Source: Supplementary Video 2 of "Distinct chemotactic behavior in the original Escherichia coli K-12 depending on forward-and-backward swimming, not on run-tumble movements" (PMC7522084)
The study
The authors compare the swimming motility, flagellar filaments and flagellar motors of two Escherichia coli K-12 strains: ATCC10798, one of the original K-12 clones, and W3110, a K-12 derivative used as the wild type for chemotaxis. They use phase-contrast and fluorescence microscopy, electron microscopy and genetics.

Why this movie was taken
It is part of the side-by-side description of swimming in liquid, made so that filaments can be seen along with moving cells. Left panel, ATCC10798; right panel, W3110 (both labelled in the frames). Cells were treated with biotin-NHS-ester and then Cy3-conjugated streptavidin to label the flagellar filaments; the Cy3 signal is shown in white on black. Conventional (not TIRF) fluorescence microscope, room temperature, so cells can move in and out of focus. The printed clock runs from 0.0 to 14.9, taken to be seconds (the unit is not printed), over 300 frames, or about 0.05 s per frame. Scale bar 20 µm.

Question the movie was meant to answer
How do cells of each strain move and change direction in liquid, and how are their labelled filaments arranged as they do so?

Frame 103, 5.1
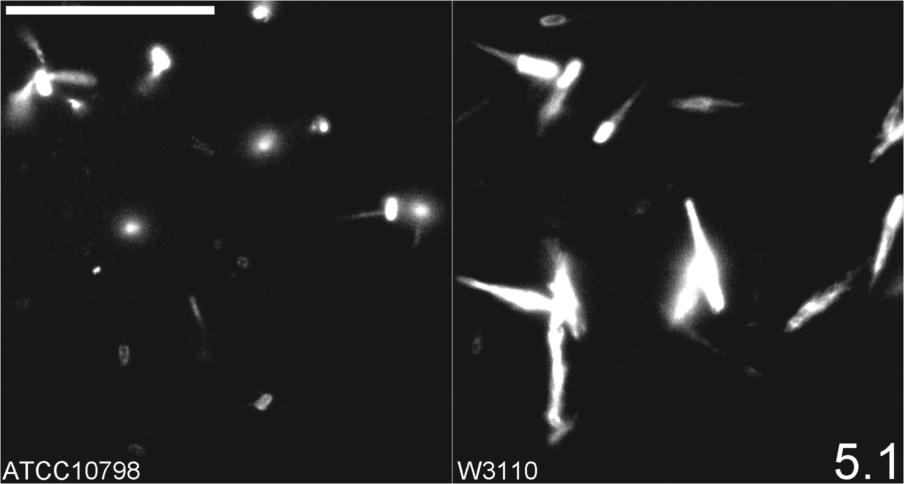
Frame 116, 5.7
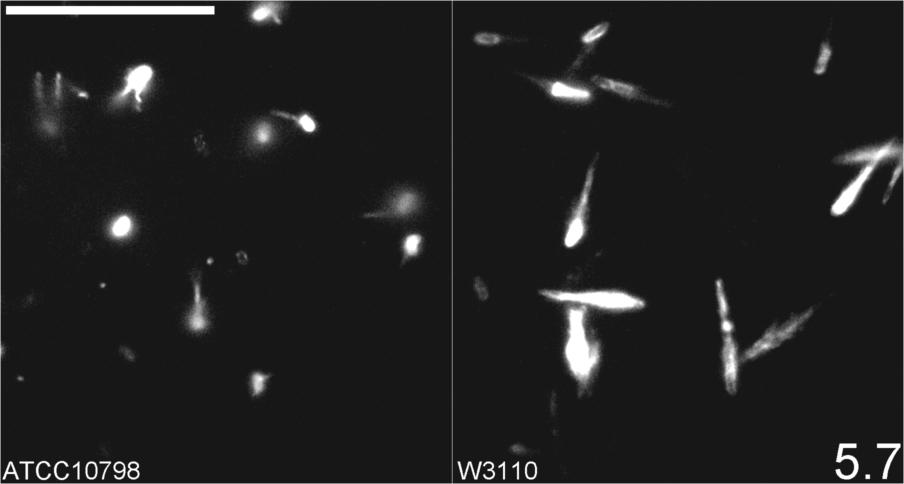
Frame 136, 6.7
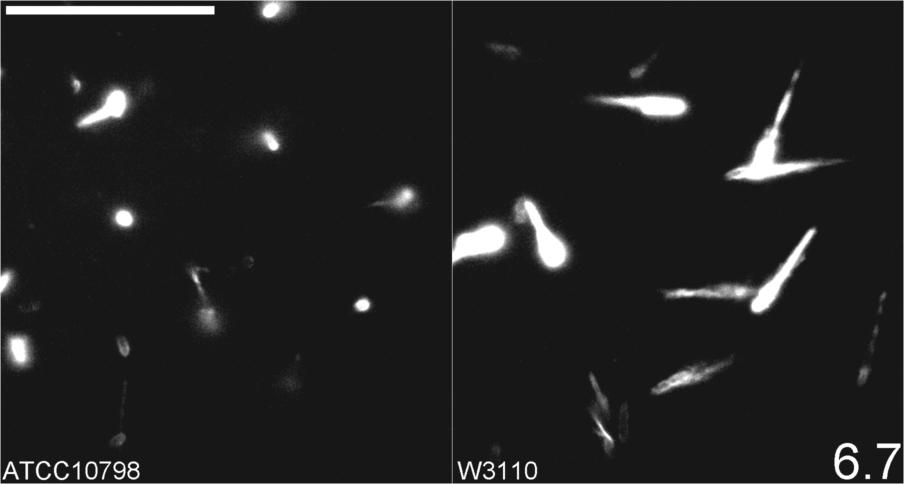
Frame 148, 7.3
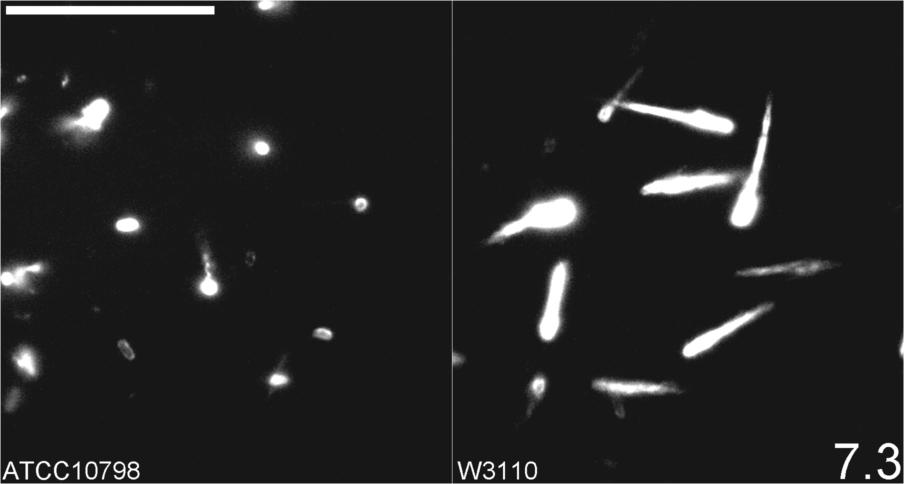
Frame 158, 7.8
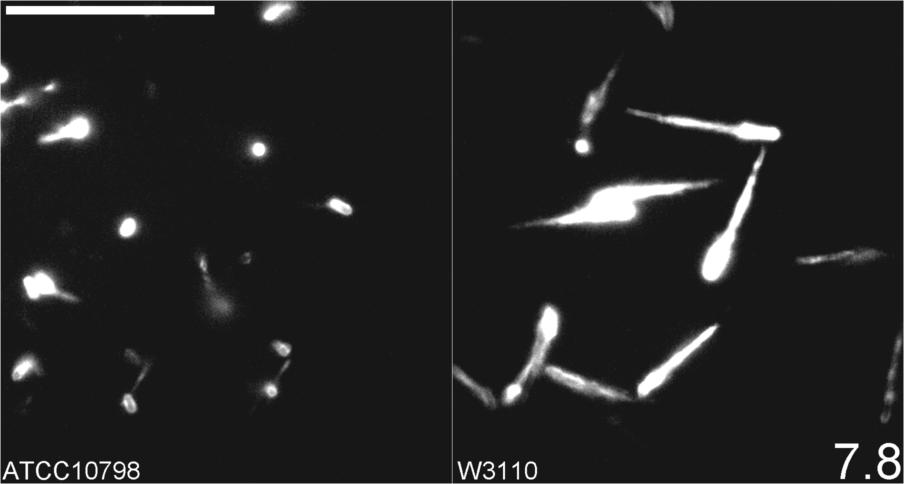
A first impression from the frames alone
Filament-first ATCC10798 cells all curve the same way, which could report motor direction. Seen by eye on the contact sheets: the long-followed cell heads down, then left, then slightly up (about frames 103-180), and its next filament-first leg goes from up-left to up (196-225). The central cell goes from up to up-right (about 150-265). The right-hand cell goes from left to up-left and then up (129-225). The late-entering cell goes from left to up (223-300). All of these are clockwise turns. Established knowledge: near a wall, a cell pushed by a left-handed bundle turning counterclockwise curves in one sense, and reversing the motor retraces the curve. Inference by mirror symmetry: a right-handed filament pulling while turning counterclockwise should curve in the same sense as a normal run, whereas a left-handed filament pulling by clockwise rotation should curve in the opposite sense. W3110 runs could therefore calibrate the sense and give rotation direction without resolving rotation. One W3110 runner curves clockwise strongly (146-206), but others bend both ways, so the calibration is weak here. The earlier notes did not look for a shared curving sense in ATCC10798.

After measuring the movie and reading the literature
Filament-first bacteria lean clockwise only on long legs
Three of four named E. coli cells swimming with their filaments in front bend clockwise, but over all such legs the split is 13 clockwise to 12 counterclockwise, and the bend changes sign at only 5 of 11 switches between filament-first and body-first swimming, so it does not report motor direction here.

ATCC10798 carries right-handed curly filaments and swims either body first or filaments first. The first reader saw four filament-first cells turn clockwise and asked whether the shared bend could report which way the motor turns. The tests that idea needs came out against it in this movie.

If rotation sense set the bend, it should change sign when a cell switches between filament-first and body-first swimming. It does so in 5 of 11 adjacent pairs, from five tracks. The normal strain beside them should supply a calibration, but W3110 turns average 3.1 ± 3.5°/s, indistinguishable from none. Height above glass and image flip are not known, and bare drifting cells were not available.

What is seen is narrower. I tracked the cells in the left panel and scored where filaments pointed. Three of the four named cells bend clockwise: the long-followed cell by 103° and 59°, the central cell by 80°, the right-hand cell by 57°. In the 103° arc the bundle is visible only near the ends. The late-entering cell's swimming legs bend counterclockwise, and its turn upward comes at a near-stop. Over all filament-first legs the split is 13 clockwise to 12 counterclockwise. Only longer legs lean clockwise, 10 of 14 at 5 µm or more, p=0.035 with a cut chosen afterwards. A two-bundle cell bends 44° the other way, and most long legs are not steady arcs. Body-first legs lean counterclockwise, 9 of 14, not significantly.

Real wall circling looks different. In Video 8, 49 of 54 strongly bending tracks of cells with normal filaments (pYS10) go counterclockwise, so the method detects it; 21 of 23 tracks of cells with curly flagellin (pSHU61) go the same way. That fits the reader's mirror argument if those cells swim mostly backward, but filaments are unseen there. SHU102, also normal, is mixed, and in Video 1 the two strains bend oppositely, 4 tracks each.

The paper settles motor direction by TIRFM: backward swimming is counterclockwise rotation of a right-handed filament. Fig. 1b and 4f plot circles without measuring handedness, and Fig. 2 shows both modes without paths. Reading motor direction from circle sense is established in Helicobacter pylori, and the same inference is made in Vibrio cholerae, both left-handed.

So this is most likely wall circling on a few legs diluted by noise, or chance; I cannot separate them. A right-handed case of the known rule remains possible, and would need filaments imaged at known height through many reversals.

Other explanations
(a) Chance: random heading changes in a handful of cells (about 45%). For: 13 to 12 over all legs, p=0.82; 5 of 11 sign changes; bias only above a cut chosen afterwards; first and last thirds do not correlate. Against: two CW arcs of about 26 µm; CI 4 to 21°/s at 5 µm or more.
(b) Flow or stage drift (under 5%). Against: faint ring-like bodies stay put while cells move in all directions; two slow bright cells, T5 and T6, moved net 10 and 41 px and gave no scorable legs. Three legs without a visible filament turn both ways (-10°, +90°, +43°); no freely drifting bare cells were available for a real null.
(c) Tracking swap where T20 and T37 cross near f201-205 (under 5% as the whole cause). At f196-220 the bundle-bearing cell turns up-right; T20's later path is less certain.
(d) Several or uneven bundles steering the body: a contributor that adds turns of both signs; two bundles are visible in T14.
(e) Curvature as a usable motor-direction gauge in this movie (about 5%). Came out against: flat W3110 calibration and 5 of 11 sign changes.

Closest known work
PMC7834020 (opened, passages), the nearest: Helicobacter pylori, left-handed filaments, viewed from the bulk fluid; circles are CW when CCW rotation pushes and CCW when CW rotation pulls, and circle sense told pusher from puller without seeing flagella (116 cells). Same: turning sense as a readout of motor direction. Differs: left-handed, polar, known surface. Left as new: only the right-handed-filament case, which this movie does not show.
PMC8478464 (opened, passages): Vibrio cholerae forward runs curve right-handed along the bottom surface, read as a left-handed flagellum pushed by CCW rotation.
PMC4438609 (not opened, abstract): simulated E. coli; circle sense and curvature depend on surface properties, a caution.
PMC7522084 (source, opened): gives handedness and rotation sense directly.
Four searches found no direct measurement for right-handed or curly-filament swimmers; openly licensed papers only.

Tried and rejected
First tracker without motion prediction mixed up cells at crossings; replaced. Adjacent-mode sign-change test in this movie, run last: 5 of 11, came out against. SHU102 fluorescence (Video 9) as calibration: 24 CW, 13 CCW beyond 15°, mean +5.8 ± 4.4°/s, too weak, filament polarity not scored. Video 13 ATCC10798: no scorable legs, no information; W3110 there, 11 of 16 tracks CCW, p=0.21. Reversal pairs in other movies: pSHU61 6 of 8, ATCC10798 2 of 4, pYS10 4 of 6, SHU102 7 of 19; the normal-filament controls do not give a clean baseline. Cannot be run here: TIRF, known height above one surface, locked motors, bare drifting cells.

